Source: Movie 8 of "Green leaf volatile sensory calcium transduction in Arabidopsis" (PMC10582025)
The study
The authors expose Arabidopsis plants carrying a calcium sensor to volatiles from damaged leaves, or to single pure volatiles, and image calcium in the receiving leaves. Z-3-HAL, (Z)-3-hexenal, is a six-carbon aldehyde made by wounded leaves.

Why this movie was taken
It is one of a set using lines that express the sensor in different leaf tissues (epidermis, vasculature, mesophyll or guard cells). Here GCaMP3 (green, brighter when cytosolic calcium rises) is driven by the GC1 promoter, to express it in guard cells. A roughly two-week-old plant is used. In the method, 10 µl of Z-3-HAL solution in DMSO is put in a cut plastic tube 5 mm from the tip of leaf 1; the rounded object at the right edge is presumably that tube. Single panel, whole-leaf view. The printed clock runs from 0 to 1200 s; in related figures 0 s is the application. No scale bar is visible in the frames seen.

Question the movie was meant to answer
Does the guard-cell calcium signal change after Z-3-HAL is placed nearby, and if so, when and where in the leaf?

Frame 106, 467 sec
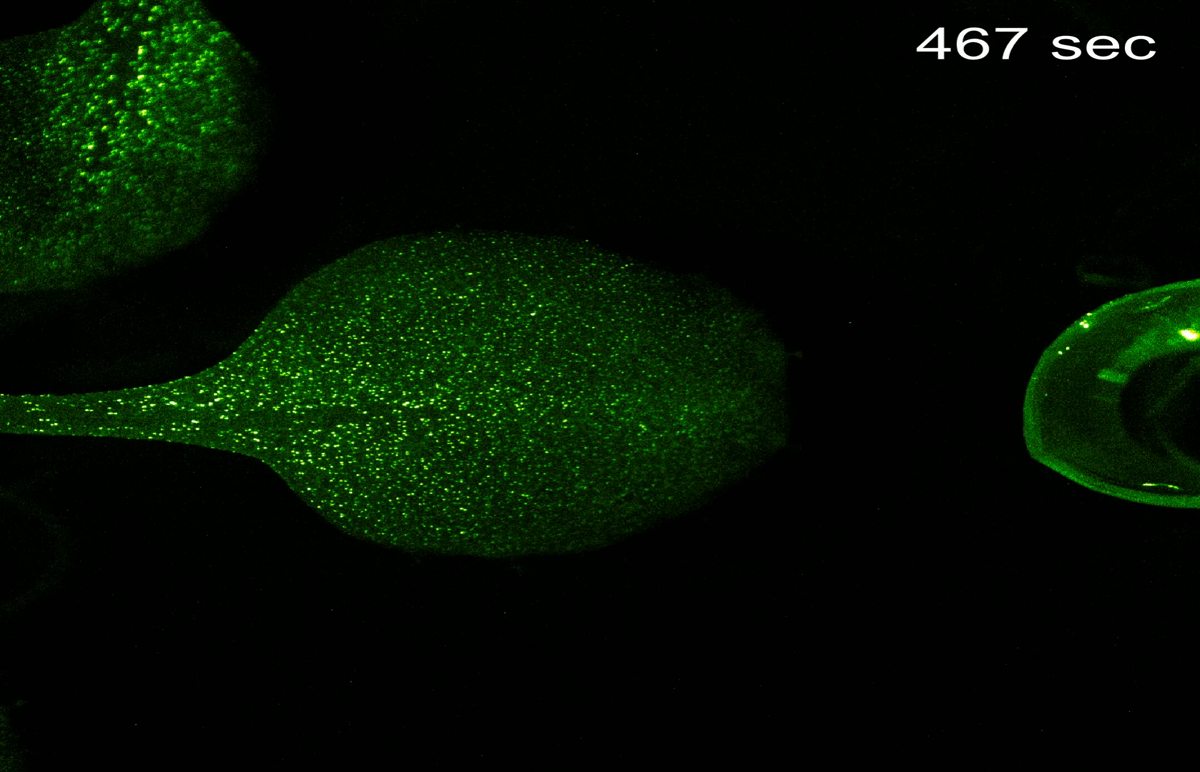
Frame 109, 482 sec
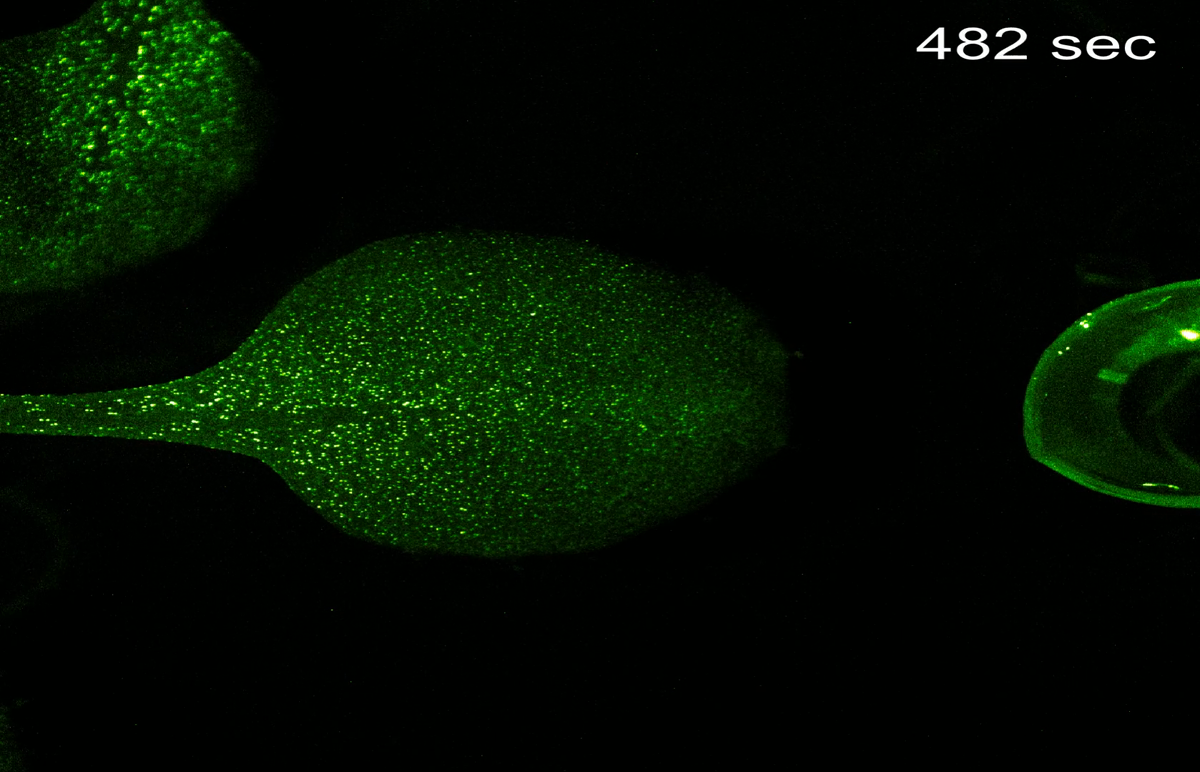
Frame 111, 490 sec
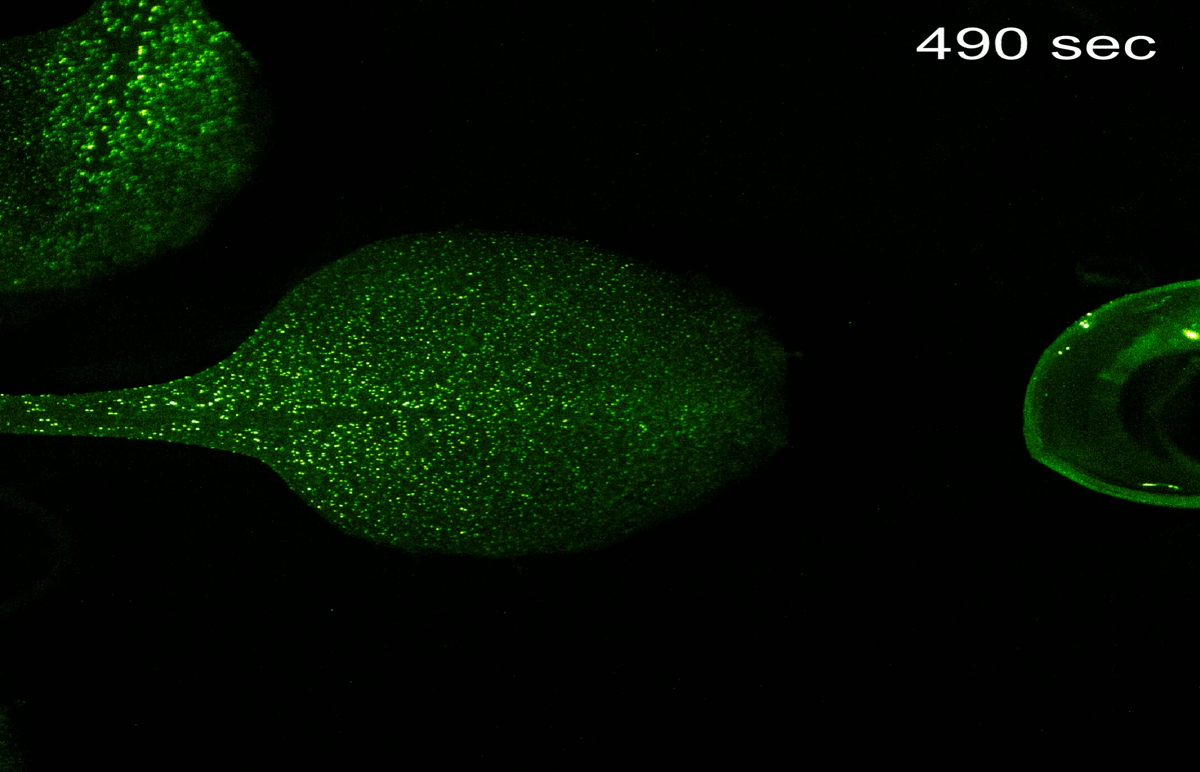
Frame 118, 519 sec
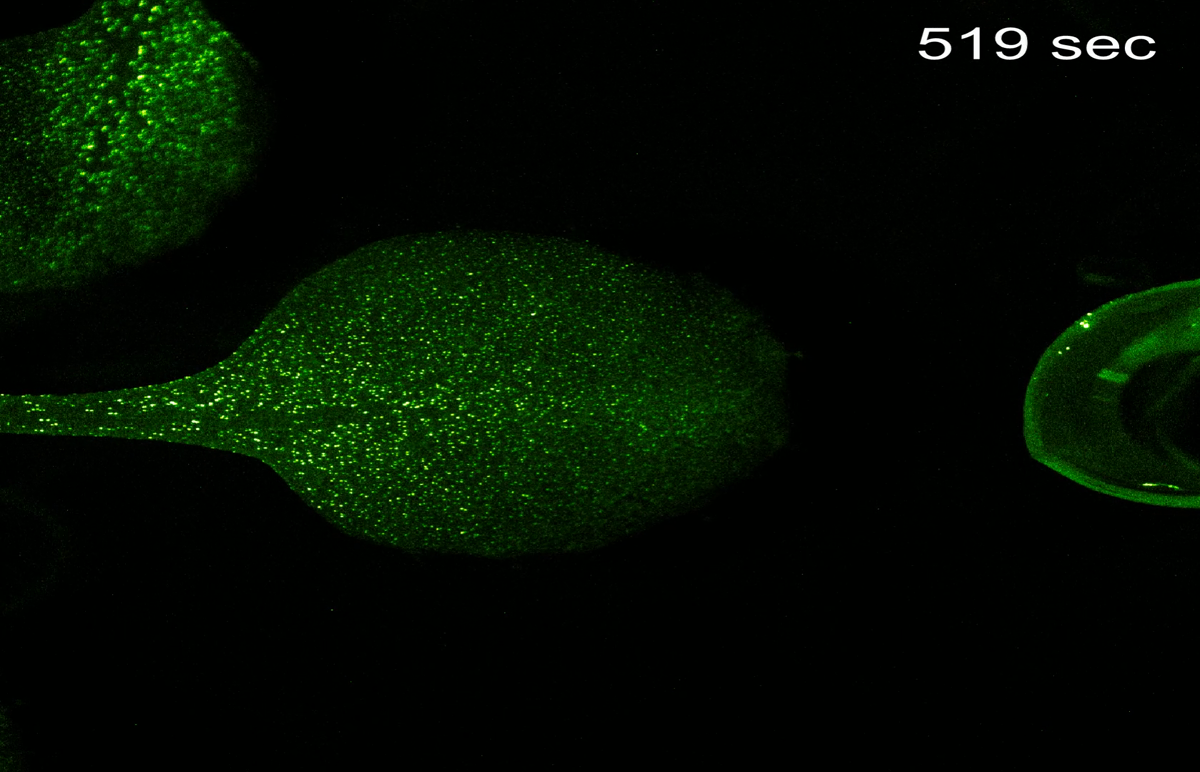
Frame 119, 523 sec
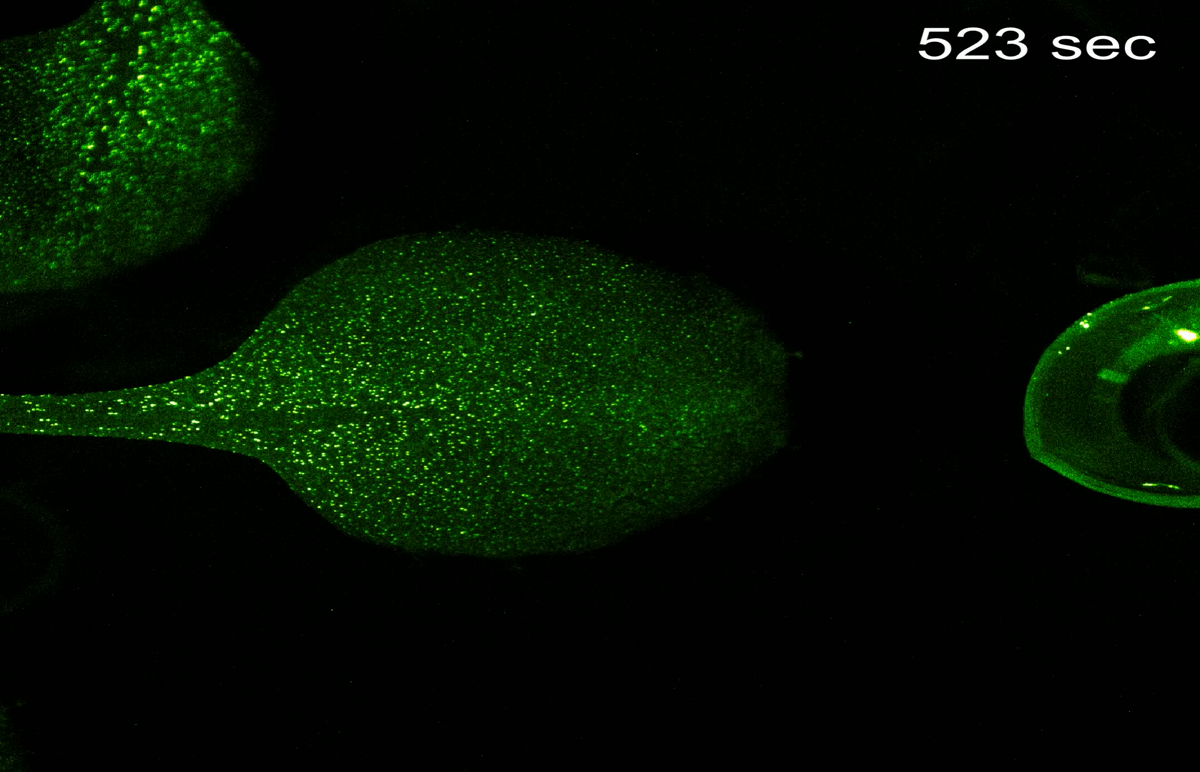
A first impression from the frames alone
A second, slower diffuse signal follows the guard-cell response and is still rising at the end. From about 330 s the tissue between the points brightens steadily while the points themselves fade, so the two signals move in opposite directions. The lag after the local guard-cell rise appears to lengthen with distance: roughly 4 to 5 minutes near the tip, around 10 minutes at the base, and none clearly seen on the neighbouring leaf by 1200 s. That suggests a cumulative-dose process. Aldehyde-induced autofluorescence is the preferred reading because companion recordings with vascular and epidermal sensors show a similar signal. Calcium in cells with leaky GC1 expression, or damage to chloroplasts or membranes, is not excluded.

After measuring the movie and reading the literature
Slow leaf-wide glow inflates the guard-cell calcium signal
After one leaf met the wound vapour hexenal, its stomata brightened and partly faded while the tissue between them, and leaf hairs, glowed ever brighter, so a whole-area "guard-cell calcium" trace of it keeps rising on light that is mostly not from guard cells.

The test that would settle the cause, a sensor-free leaf at the same settings, does not exist in this paper's material. What follows separates what is seen from what is guessed.

Seen, in one leaf: when the guard-cell sensor line meets Z-3-hexenal, its stomata brighten from tip to base and then partly fade, while the tissue between them brightens and is still doing so at 20 minutes. With drift corrected, this holds in 10 of 10 zones covering 650 stomatal spots. Near the tip, stomatal contrast goes from 10 to 64 and back to 30, while the tissue between goes from about 30 at 300 s to 91. The first reader's fading is real but exaggerated by drift. The lag is longer at the blade base (about 9.5-12 minutes) than at the tip (4-7 minutes, using a trichome and a fitted break). It is not strictly ordered, the tip break falls on brightness steps, and the petiole goes against it with a lag of 151-319 s.

The late glow includes trichomes. In a confocal movie of the same line, a faint pavement-like network appears from about 143 s while guard cells dim, though slight focus drift may contribute. The vasculature line glows between its veins and in trichomes too, but without a distance-ordered break. The mesophyll movie shows no such rise in dark margins, at an exposure too low to count. The epidermal line rises similarly but carries the sensor there.

Guessed: fluorescence caused by the aldehyde itself (about 45%) or real epidermal calcium seen through off-target sensor (about 43%). For the first: two lines not meant to label epidermis show it, and glutaraldehyde is known to induce autofluorescence. For the second: the GC1 promoter's authors mention fluorescence in some epidermal cells, and the epidermal line rises late in distance order. Blocker traces stop near 500 s, too early to decide.

The paper plots this signal without separating it. Its pGC1 region averages rise to 1200 s in eight plants (Fig. 6e), while its confocal guard cells return near baseline by 300 s (Fig. 7g). In the leaf measured, the late part of such an average is mostly not guard cells; whether that holds in the other plants was not measured. The paper's early onset order rests on the first minutes and is not touched. Amplitude and duration in the guard-cell line are affected under either cause; the epidermal trace only if the glow needs no sensor.

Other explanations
1. Real, slow epidermal calcium reported by off-target GCaMP3 (about 43%, essentially level with the preferred reading). For: GC1-promoter authors saw fluorescence in some epidermal cells of some plants, data not shown; outlines fit thin cytosol; the epidermal line rises late and in order of distance (breaks 262, 352, 532 s distal to base; Fig. 6e-g). Against: guard-cell and vasculature lines would both need to leak into epidermis and trichomes. Not tested.
2. Damage or water-soaking changing scatter or native fluorescence as sole cause (about 8%). For: toxicity at high dose. Against: an isolated trichome, 1 measured, 4 to 202 on black background.
3. Lamp, gain, focus or glare artefact (about 3%). For: brightness steps in the recording; tube and ring brighten. Against: neighbour leaf and background do not; spots fall while glow rises.
4. Guard-cell calcium as the diffuse signal (about 1%). Against: spot contrast falls in 10 of 10 zones.

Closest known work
Nearest: PMC10582025 (opened, source). Same movie and averages; what is left as new is that the late part of the guard-cell-line average comes mostly from between the stomata, in the one leaf measured.
PMC2323621 (opened, passages): GC1 promoter; some pGC1::YC3.60 plants fluoresce in some epidermal cells. No hexenal, no slow glow.
PMC7288016 (opened, passages): glutaraldehyde induces autofluorescence in plant tissue; a fixative, not a C6 volatile on a living leaf.
PMC3340338 (opened, passages): Z-3-hexenal vapour lowers Fv/Fm within 5 h and damages leaves at high dose; the passages read contain no green-channel imaging.
PMC12193613 (not opened; search listing only): Z-3-hexenal binding amino groups.
Seven title-and-abstract searches returned no report of hexenal-induced green fluorescence in sensor-free leaves.

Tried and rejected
- Fixed-position spots suggested contrast falls to about zero; rejected after drift correction. A first script failed on a library argument.
- A strict rule that lag grows with distance: dropped. It holds tip against base in the blade, not zone by zone, not in the petiole, and not in Movie 10.
- Mesophyll movie as negative control: dark margins flat, but tube brightness 2.6 against 38-85 elsewhere, so an equal glow would be a few units.
- Emulated averages: tip dF/F0 ~3.7-4.6 at the end against ~0.7 in Fig. 6e; movie is display-scaled, so amplitudes are not comparable.
- Epidermal-line root brightening 52 to 231: plant of origin and expression unknown; not used.
- Neighbour leaf as proof of a dose threshold: its guard cells respond at ~300-360 s and its dose is unknown; weak. A cumulative-dose process is therefore possible but untested.

